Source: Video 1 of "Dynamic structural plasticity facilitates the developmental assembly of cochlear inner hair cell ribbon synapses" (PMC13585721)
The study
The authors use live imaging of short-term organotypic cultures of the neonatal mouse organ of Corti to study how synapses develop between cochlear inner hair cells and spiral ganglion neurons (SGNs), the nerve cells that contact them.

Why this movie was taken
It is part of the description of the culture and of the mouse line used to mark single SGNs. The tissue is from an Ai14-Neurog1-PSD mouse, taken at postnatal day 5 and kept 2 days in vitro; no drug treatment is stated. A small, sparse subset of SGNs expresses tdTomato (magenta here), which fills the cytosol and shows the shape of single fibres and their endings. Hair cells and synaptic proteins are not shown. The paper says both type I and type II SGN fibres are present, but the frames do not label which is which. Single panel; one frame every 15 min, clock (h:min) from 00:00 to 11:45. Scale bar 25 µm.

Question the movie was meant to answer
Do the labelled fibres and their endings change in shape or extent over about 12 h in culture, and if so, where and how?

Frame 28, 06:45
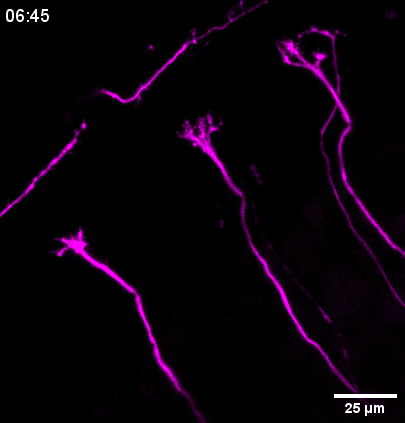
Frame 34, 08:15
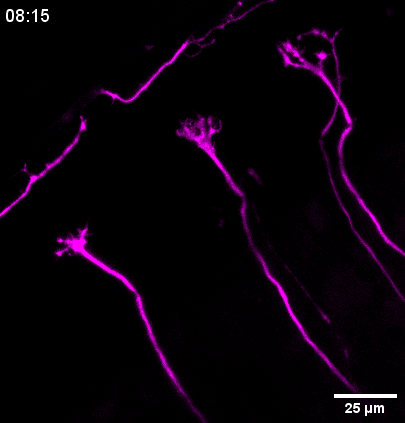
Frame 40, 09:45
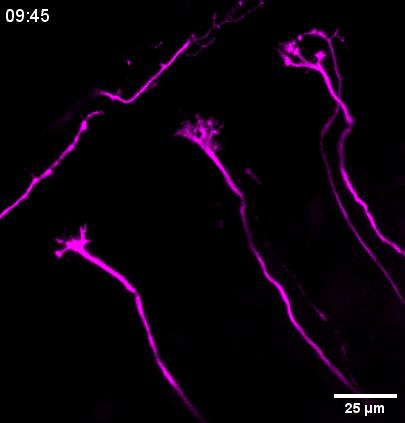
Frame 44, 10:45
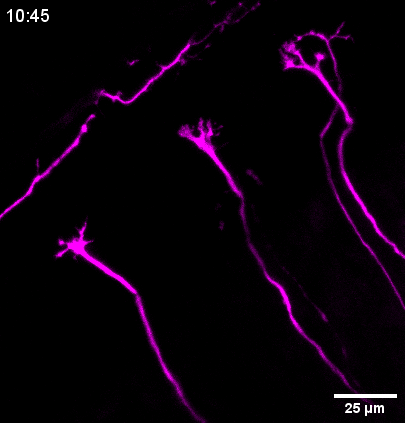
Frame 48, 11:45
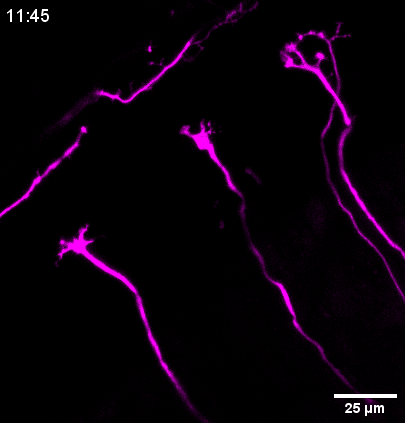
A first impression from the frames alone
One branched ending collapses inward in about 2 h: the base balloons while the side processes break into beads. After roughly 10 h of balanced remodelling, the crown loses area from about 10:00. The fingers thicken and the base swells and brightens by 11:00-11:15. The processes on one side are a row of separate dots at 11:45. The order seems to be crown loss and base filling first, beading last. This suggests mainly resorption into the parent, with fragmentation limited to the thinnest branches. Both modes would then occur in one arbor at the same time. The age lies within the known period of terminal branch loss, but a local injury response would look similar. The mechanism is inferred.

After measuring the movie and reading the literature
A nerve ending collapses as its fibre thins
In one of three clearly branched nerve endings in a 12-hour film of cultured newborn mouse cochlea, the crown lost about a third of its area and its base swelled in the last 75 to 105 minutes, while half of the measured lengths of its own fibre dimmed; this looks more like one failing fibre than tidy developmental trimming, but the film ends before the outcome.

What is missing first: no raw depth stacks, no unsaturated intensities, no death marker and no frames after 11:45. The cause and fate of this event are therefore untested, and it is one event in one of three clear terminals in one movie.

What is seen is solid. For ten hours the middle ending extends and withdraws fingers without losing area. From 10:30 its crown shrinks, 31% below its 10:00 value by 11:45; the left and right endings change by +4% and -3%. Its base fills: the largest near-saturated disc grows from 1.8 to 5.0 um, beyond anything earlier. At a lower threshold it stays within its earlier range, so brightening is measured, while widening rests mainly on a visible bulge. The row of dots on the right is visible at 11:45 but my object count did not confirm it, and dotty processes already appear at 10:30-10:45. 'Beading last' is not secure.

The first reader missed the parent fibre. In 7 of 14 eight-um lengths its signal ends below anything in the preceding eight hours; in the two neighbouring fibres this happens in 0 of 19. Other lengths, including a bright segment at 63-71 um, hold. Local trimming of branches should leave the parent intact. I therefore favour early injury or degeneration of this one fibre (about 45%). The authors concede that culturing amplifies neuron loss.

Two results speak against me. Unconnected label beside the fibre fades as well, to 0.58, 0.91 and 0.66, and earlier it had partly covaried with the adjacent shaft and, for one fragment, with crown area (r 0.54-0.63 in 3 of 15 pairs). A local depth change may explain part of the dimming, though earlier dips of that label left crown and shaft at 0.92-1.06. And the shaft never breaks on film. Depth as main cause stands at about 20%, developmental withdrawal at 25%, reversible contraction at 10%.

The paper offers the movie as plasticity and refinement and as support for stable survival. Fig. S1B shows one such fibre at a single time; the passages, captions and two supplementary figures I checked do not mention the collapse. Main figure images were unavailable.

Branch loss at this age is known from fixed tissue. That paper, PMC7418533, asks whether branches retract or fragment, and calls for time-lapse. What is left as new is one live example of crown collapse with fibre dimming. It does not answer that question.

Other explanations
1. Developmental withdrawal of branches into the parent, thinnest branches breaking up (about 25%). For: age lies in the P4-P8 drop in branch number; crown-plus-base sum is level over f42-46 (154, 147, 148, 149, 146). Against: it then falls to 133 by f48 (saturated) and the parent fibre dims, which local pruning does not predict. Break-up of the thin branches is visual only.
2. Local depth change or tilt of this strip (about 20% as main cause; likely contributor to the dimming). For: unconnected label dims, and correlates with adjacent shaft (r 0.56, 0.63) and crown (0.54) before the event. Against: in the five earlier frames with the dimmest debris (0.76 of median) crown and shaft stayed at 0.92-1.06, and with the dimmest companions (0.80, 0.82) at 0.93-1.05, so earlier dips of this size did not reproduce the event; those dips were shallower than the event's for two of three objects. A new bulge and brighter base are not expected from defocus alone, but tilt could bring other material into view.
3. Reversible contraction within ongoing remodelling (about 10%). For: fingers extend and withdraw throughout. Against: no comparable loss earlier or in the other two terminals. Recording stops before reversal could show.

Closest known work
Nearest: PMC7418533 (opened). Same cell type and age, sparse tdTomato, fixed: branch number 9.8 at P4, 3.6 at P8. It asks whether branches retract into the main branch or fragment and slough off, and calls for time-lapse. Left as new: one live record of one terminal's crown collapsing within 75-105 min together with dimming of its own fibre; it does not answer the question.
PMC4566076 (opened): live imaging of sparse Neurog1-tdTomato SGNs at E15.5-16.5; processes retract from the outer hair cell region, no appreciable fragmentation. Earlier age.
PMC3545844 (opened): afferent retraction P0-P6, fixed.
PMC10886292 (opened): cites terminal swelling after kainate; drug-induced.
PMC6234026 (opened): branch loss before axon degeneration at mouse neuromuscular junctions in a disease model.
PMC8931412: search result only. PMC4682787 (Druckenbrod and Goodrich 2015): not readable, so prior live descriptions there are unchecked.

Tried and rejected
Object count for beads: negative, did not distinguish f48. Base disc at threshold 120: within earlier range, so widening is not established by that measure. Depth test by covariation with unconnected label: mixed, 3 of 15 correlations at 0.54-0.63, the rest at or below 0.33. Base and shaft boxes for middle and right in a check, and the mislabelled base and lobe boxes in a check: discarded. Sinuosity 1.06-1.07: no clear change. Convex hull -22% (middle) against earlier windows -11% to +12%; left hull varied by up to 19% earlier. Mass balance: impossible with saturated 8-bit pixels. Global drift, repeated frames and global gain: rejected.

